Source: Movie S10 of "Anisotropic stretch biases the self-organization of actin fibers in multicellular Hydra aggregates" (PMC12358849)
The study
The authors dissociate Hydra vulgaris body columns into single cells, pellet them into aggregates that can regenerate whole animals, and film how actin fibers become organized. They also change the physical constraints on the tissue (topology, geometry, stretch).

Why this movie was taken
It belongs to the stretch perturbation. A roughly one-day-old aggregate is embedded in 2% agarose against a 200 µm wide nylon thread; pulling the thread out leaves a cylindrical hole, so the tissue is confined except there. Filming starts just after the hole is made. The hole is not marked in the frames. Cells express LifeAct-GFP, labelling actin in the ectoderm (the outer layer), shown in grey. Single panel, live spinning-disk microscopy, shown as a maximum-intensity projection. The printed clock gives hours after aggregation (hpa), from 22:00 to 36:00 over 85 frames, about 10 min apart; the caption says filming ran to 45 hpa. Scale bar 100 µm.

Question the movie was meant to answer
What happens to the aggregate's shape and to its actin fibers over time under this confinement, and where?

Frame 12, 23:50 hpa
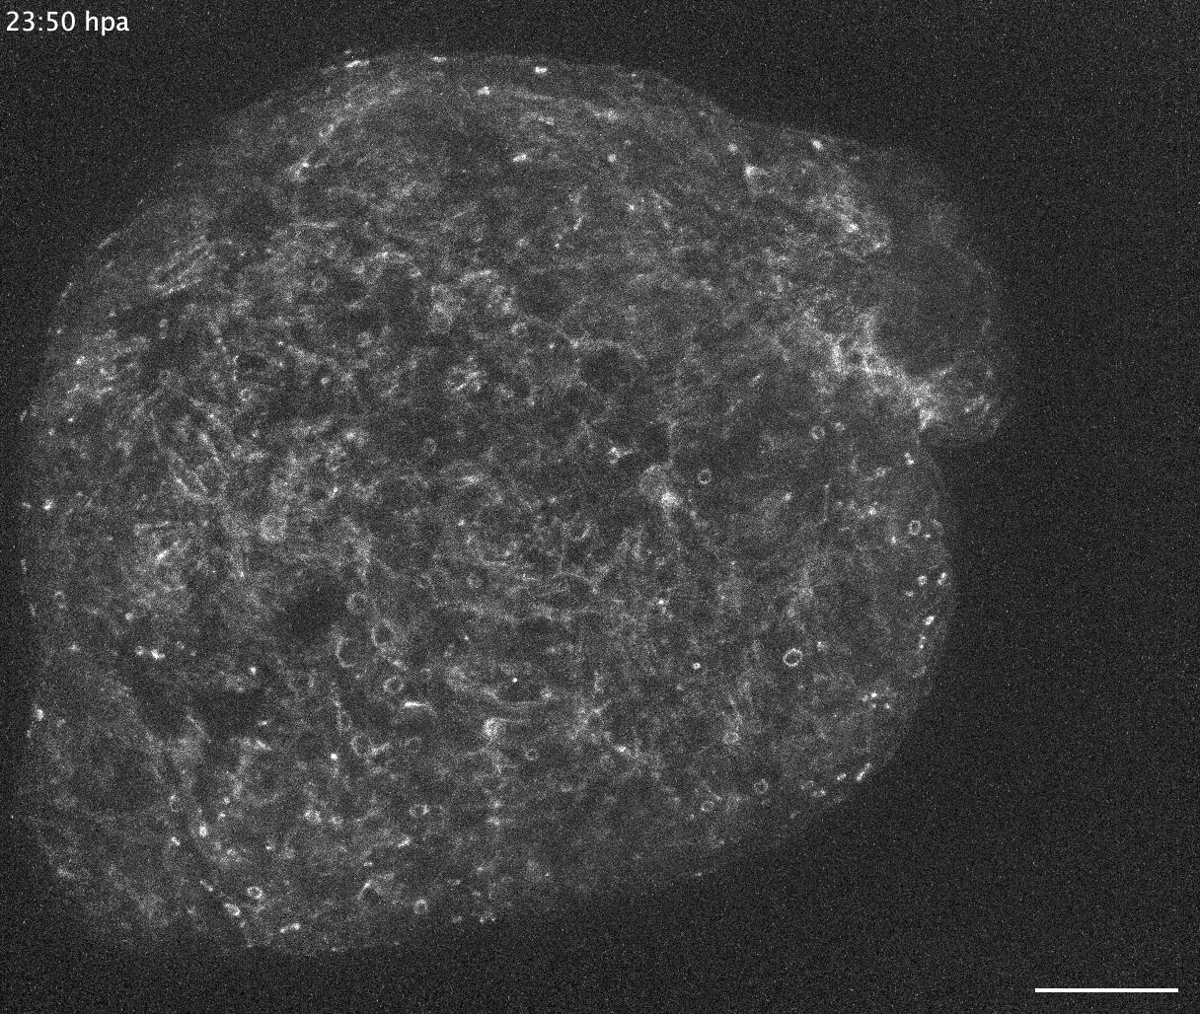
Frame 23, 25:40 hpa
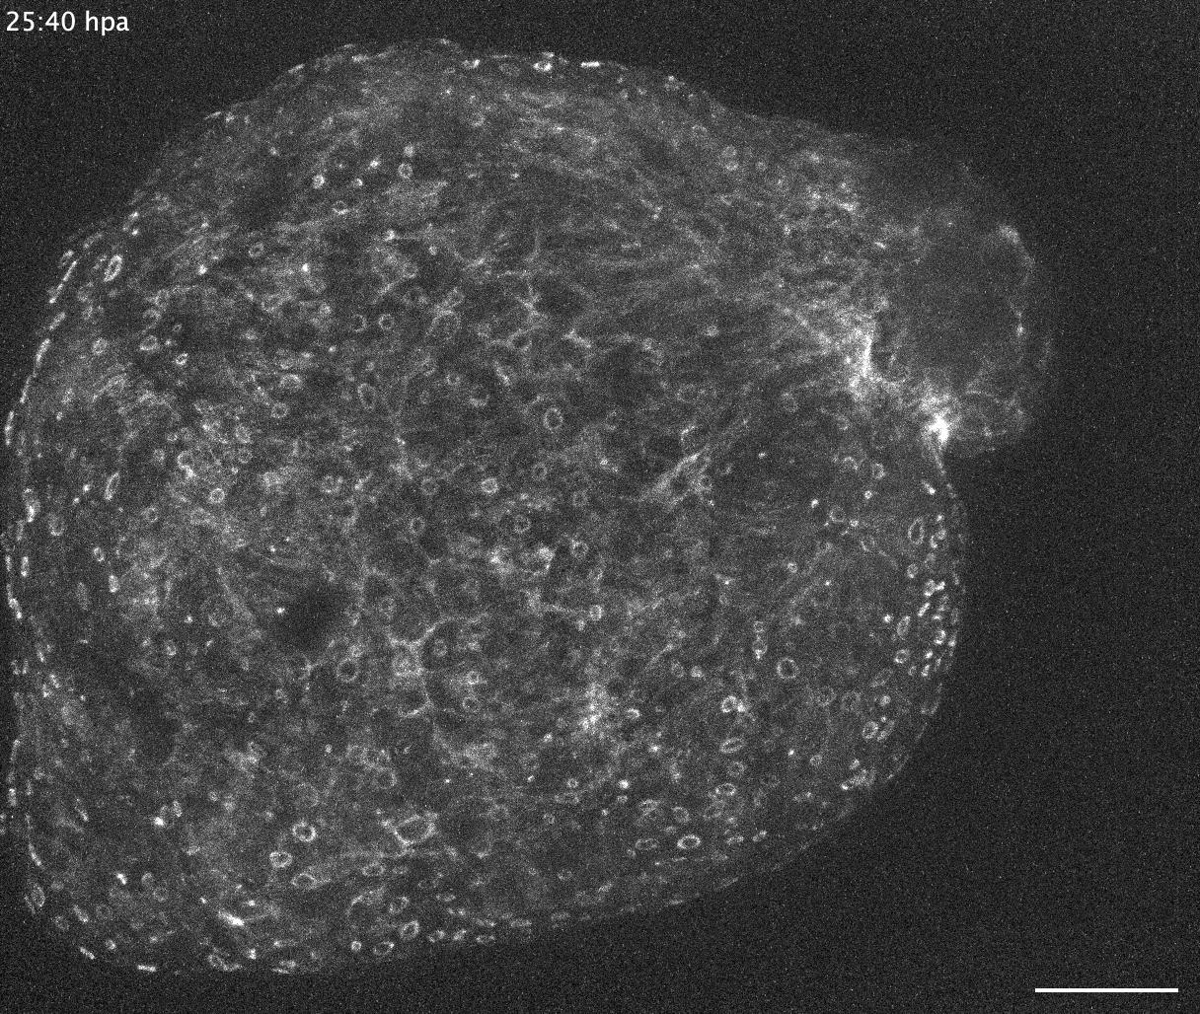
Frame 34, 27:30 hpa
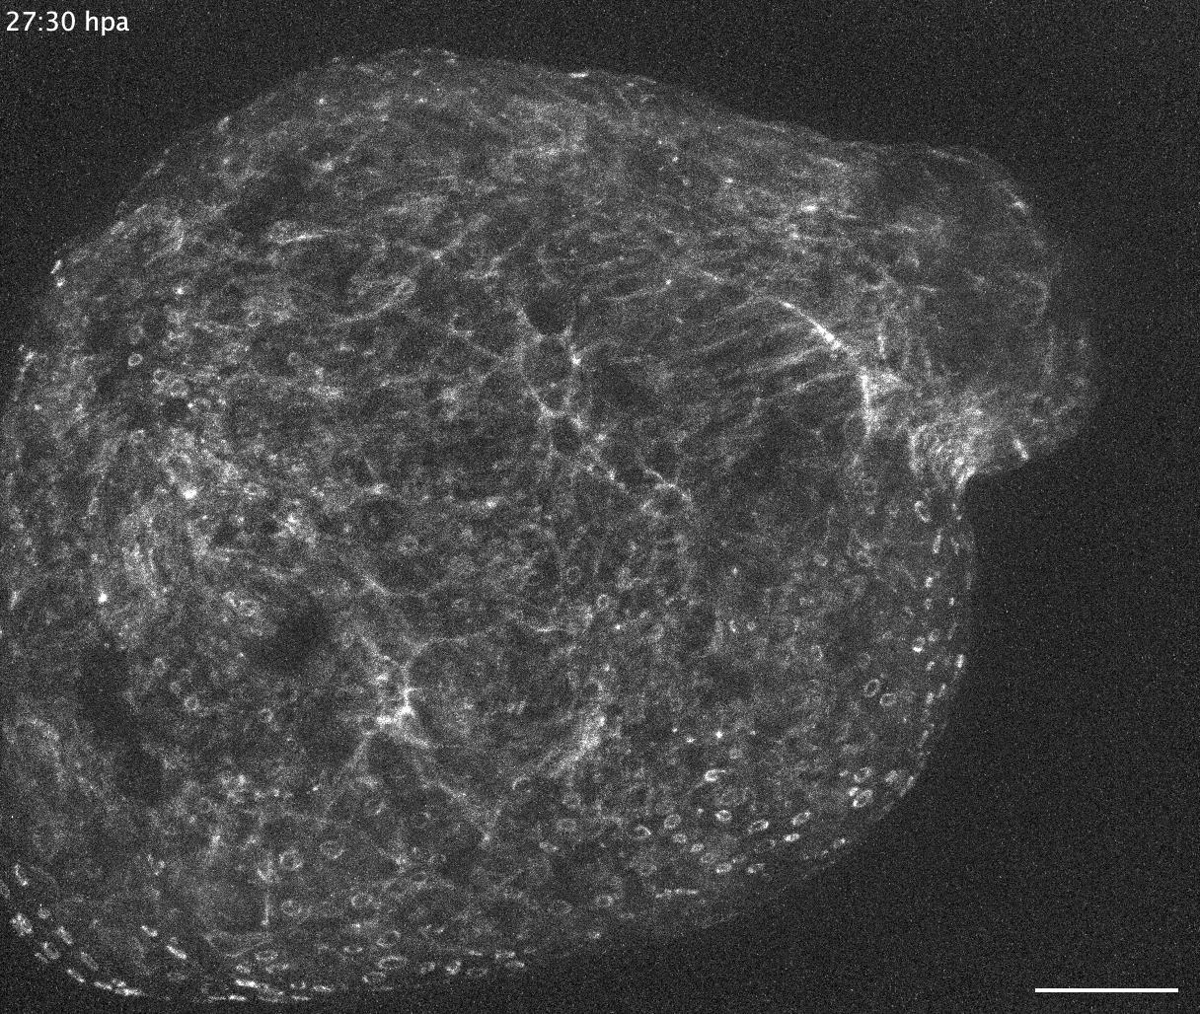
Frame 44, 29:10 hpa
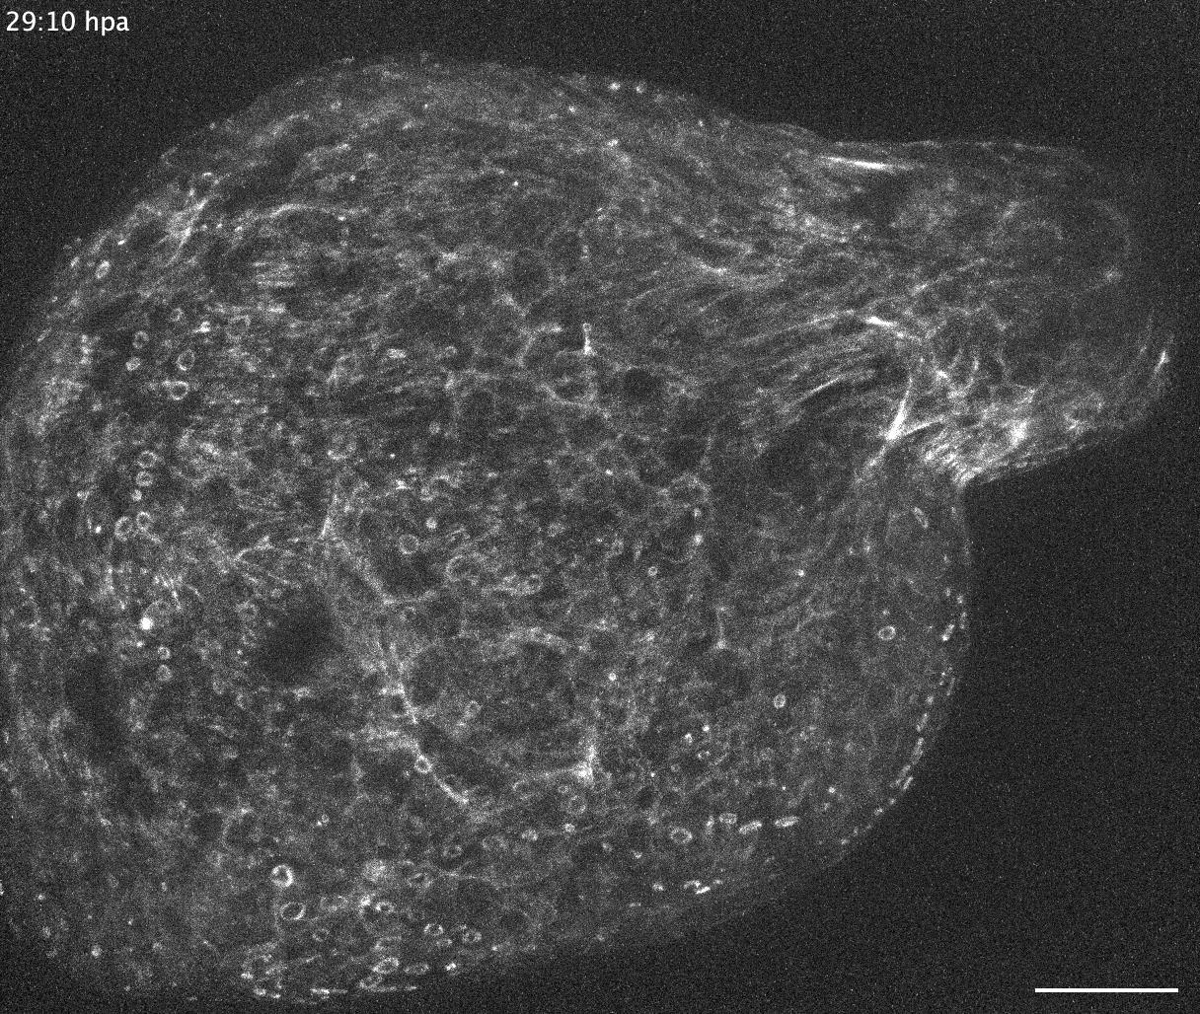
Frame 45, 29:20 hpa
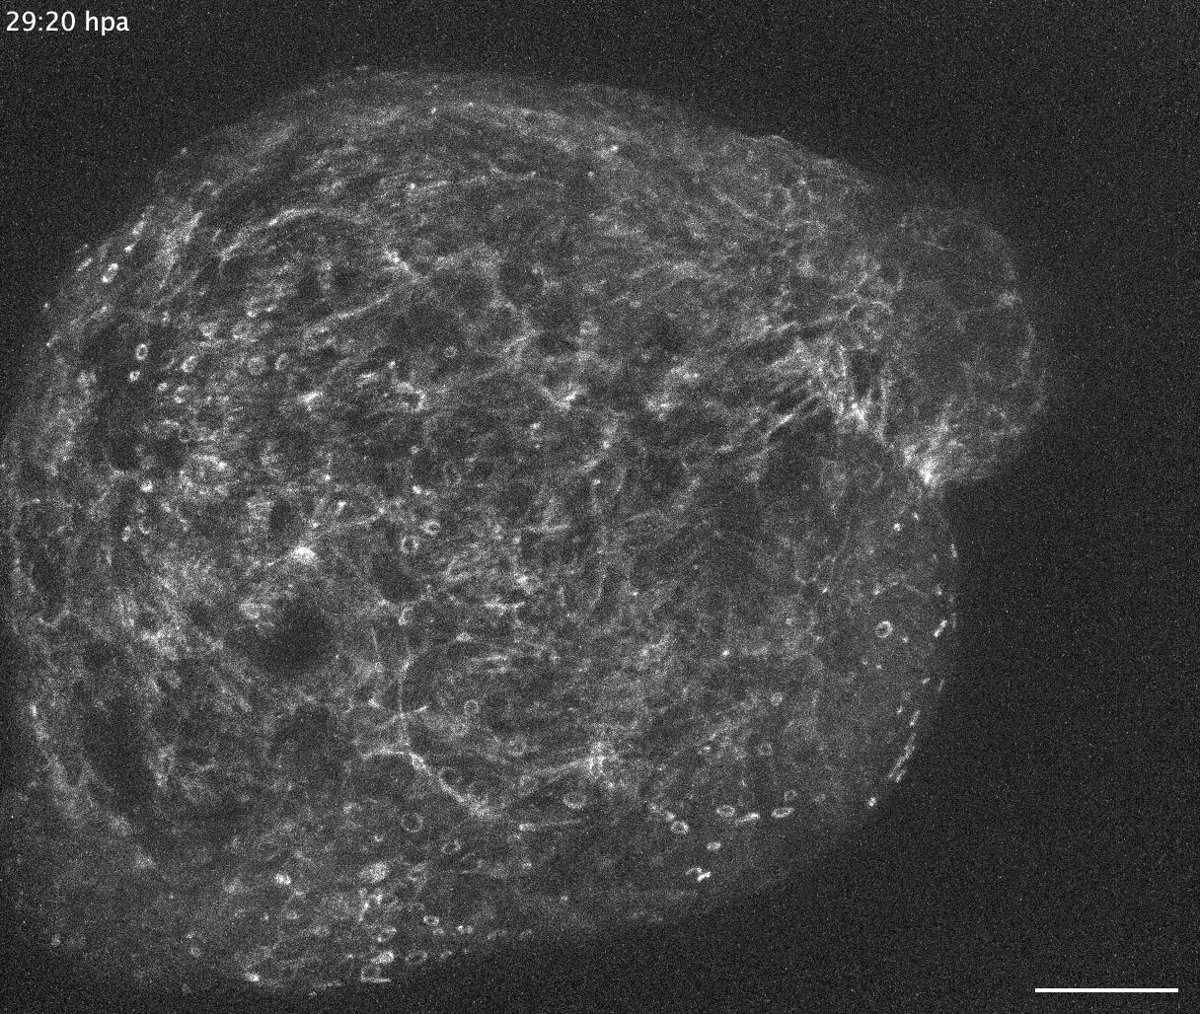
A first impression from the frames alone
Fiber order starts at the rim and spreads backward, while the free cap stays poorly ordered. Seen: actin builds at the neck by about 23:00, parallel strands appear on the shoulder about two hours later (25:20-25:40), then fan into the body (27:30) and run along the finger flanks (29:10). The cap, the least confined tissue, stays sparse or web-like throughout, even at 34:10-34:50. Inference: alignment follows directional tension or converging flow toward the opening rather than freedom to deform. A dome-shaped cap under equal tension in all directions would have no preferred axis, and would be a natural site for a fiber defect.

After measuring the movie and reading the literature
Along the hole axis, fibers align behind the neck first
In the one Hydra cell aggregate filmed pushing out through a hole, actin fibers along the line of the hole first lined up about 70 to 175 micrometres behind the opening, near tissue recently stretched in that direction; the neck followed later and the rounded tip stayed less ordered than the neck.

The claim was that fiber order starts at the rim, spreads backward and leaves the free cap disordered because the cap is stretched equally in all directions. In this one aggregate the cap difference holds, the starting place is corrected, and the explanation for the cap is not supported.

What went against it comes first. Cap stretch is not reliably isotropic: the cap base is axially stretched in 4 of 6 windows and the tip in 2 of 5, and at 32-33 h the cap is more anisotropic than the shoulder. Stretch size fails to predict order significantly in 4 of 4 windows. Tension, a cap defect and depth-resolved cap fibers cannot be tested in this movie.

What is seen: actin brightens at the neck by about 23:00 as a web without axial order. Along the hole axis, lasting order appears first about 70-175 um behind the neck, under both thresholds tried (25.3-27.0 h). One threshold gives a forward sequence to neck and cap base by 30 h; the other does not. The upper band crosses the absolute threshold earlier still, from a higher baseline. No smooth backward front exists: the mid-body lags tissue behind it. A no-hole aggregate also orders from about 28.5 h, so much late body order may be the normal programme with a direction imposed.

During the first inflation the shoulder stretched 36% along the axis and narrowed 8%, far more directional than the body. Fibers followed stretch direction better than shifted maps in 2 of 4 windows. The most stretched material lay slightly nearer the neck than the first ordered zone, and transport is too slow to explain all neck order. Stretch, convergent flow and tension remain unseparated; the cause is inference.

The distal cap is less ordered than the neck in 8 of 8 frames, and dimness does not explain it. Its flanks do align, and early on it barely differs from the body. Fiber-poor caps are clear in 2 of 4 fixed aggregates in the paper, while another has fibers close to the tip. Since the cap begins as a dim blister where the thread was, wounded or young tissue is a serious rival. Order also falls at each deflation, which the paper attributes partly to resolution.

The source paper already reports neck alignment, its extension to the center, timing and stretch as cause, and calls the tip a rounded-cell region. What is left is a positional refinement from one movie: modest interest.

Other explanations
1) Order spreads backward from the rim by fiber-fiber alignment: 10%. For: much of the body orders after the shoulder. Against: neck line orders after shoulder under both thresholds; mid-body lags farther body.
2) Ordinary time-dependent ordering, only biased in direction: about 60% for the far body, compatible with the best reading. For: S5 orders from 28.5 h; far-body stretch nearly isotropic at first. S5 differs in treatment and brightness, so onset times are only roughly comparable.
3) Cap disorder is imaging (depth, apical contours over basal fibers): 20%. Against: noise/contrast control; 2 of 4 fixed confocal aggregates show rounded cells and few fibers in the cap. For: projection only; web-like cap signal looks like cell contours.
4) Cap is wounded or young tissue lacking rebuilt fibers: 35%, raised because isotropic cap stretch failed. For: dim blister in the first hour; thread removal exerts force on the aggregate (Methods). Untested.
5) Convergent flow, not stretch or tension: not separable; the shoulder extends and narrows together.
6) Order change is inflation/resolution alone: 10%. For: falls at deflations. Against: shoulder and body order trends upward across cycles.

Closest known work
PMC12358849 (source, opened): nearest. Same experiment, neck and center alignment, stretch explanation, tip of rounded cells. Left as new: in 1 movie, order along the hole axis begins behind the neck, and a measured cap/neck difference.
PMC11925399 (opened, passages): regenerating Hydra fragments; stretching focuses in disordered caps and at aster defects. Same: poorly ordered cap beside ordered fibers. Differs: inherited order, internal contractions, no hole.
PMC5576072 (opened, passages): Hydra budding; tissue moves into the bud and muscle processes reorient. Differs: starts from ordered parental fibers.
PMC11740953 and PMC3933569 (abstracts only): compressed Hydra with defects; stress fibers along steady stretch on collagen gels.

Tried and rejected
Noise-only coherence (0.05); dimming and contrast matching; synthetic warps; per-frame strain-rate regressions, too noisy alone; stretch-size versus order map, not significant in 4 of 4 windows; direction match not significant in 2 of 4; isotropic cap stretch, not supported; second onset threshold, which breaks the tidy forward front; upper band, which crosses the absolute threshold earlier. S12 viewed, not measured. A check gave no output and was redone as; in a check the printed area and percentile columns are swapped and only coherence is used. No cap defect test. No spliced frames seen; shape jumps coincide with deflations.

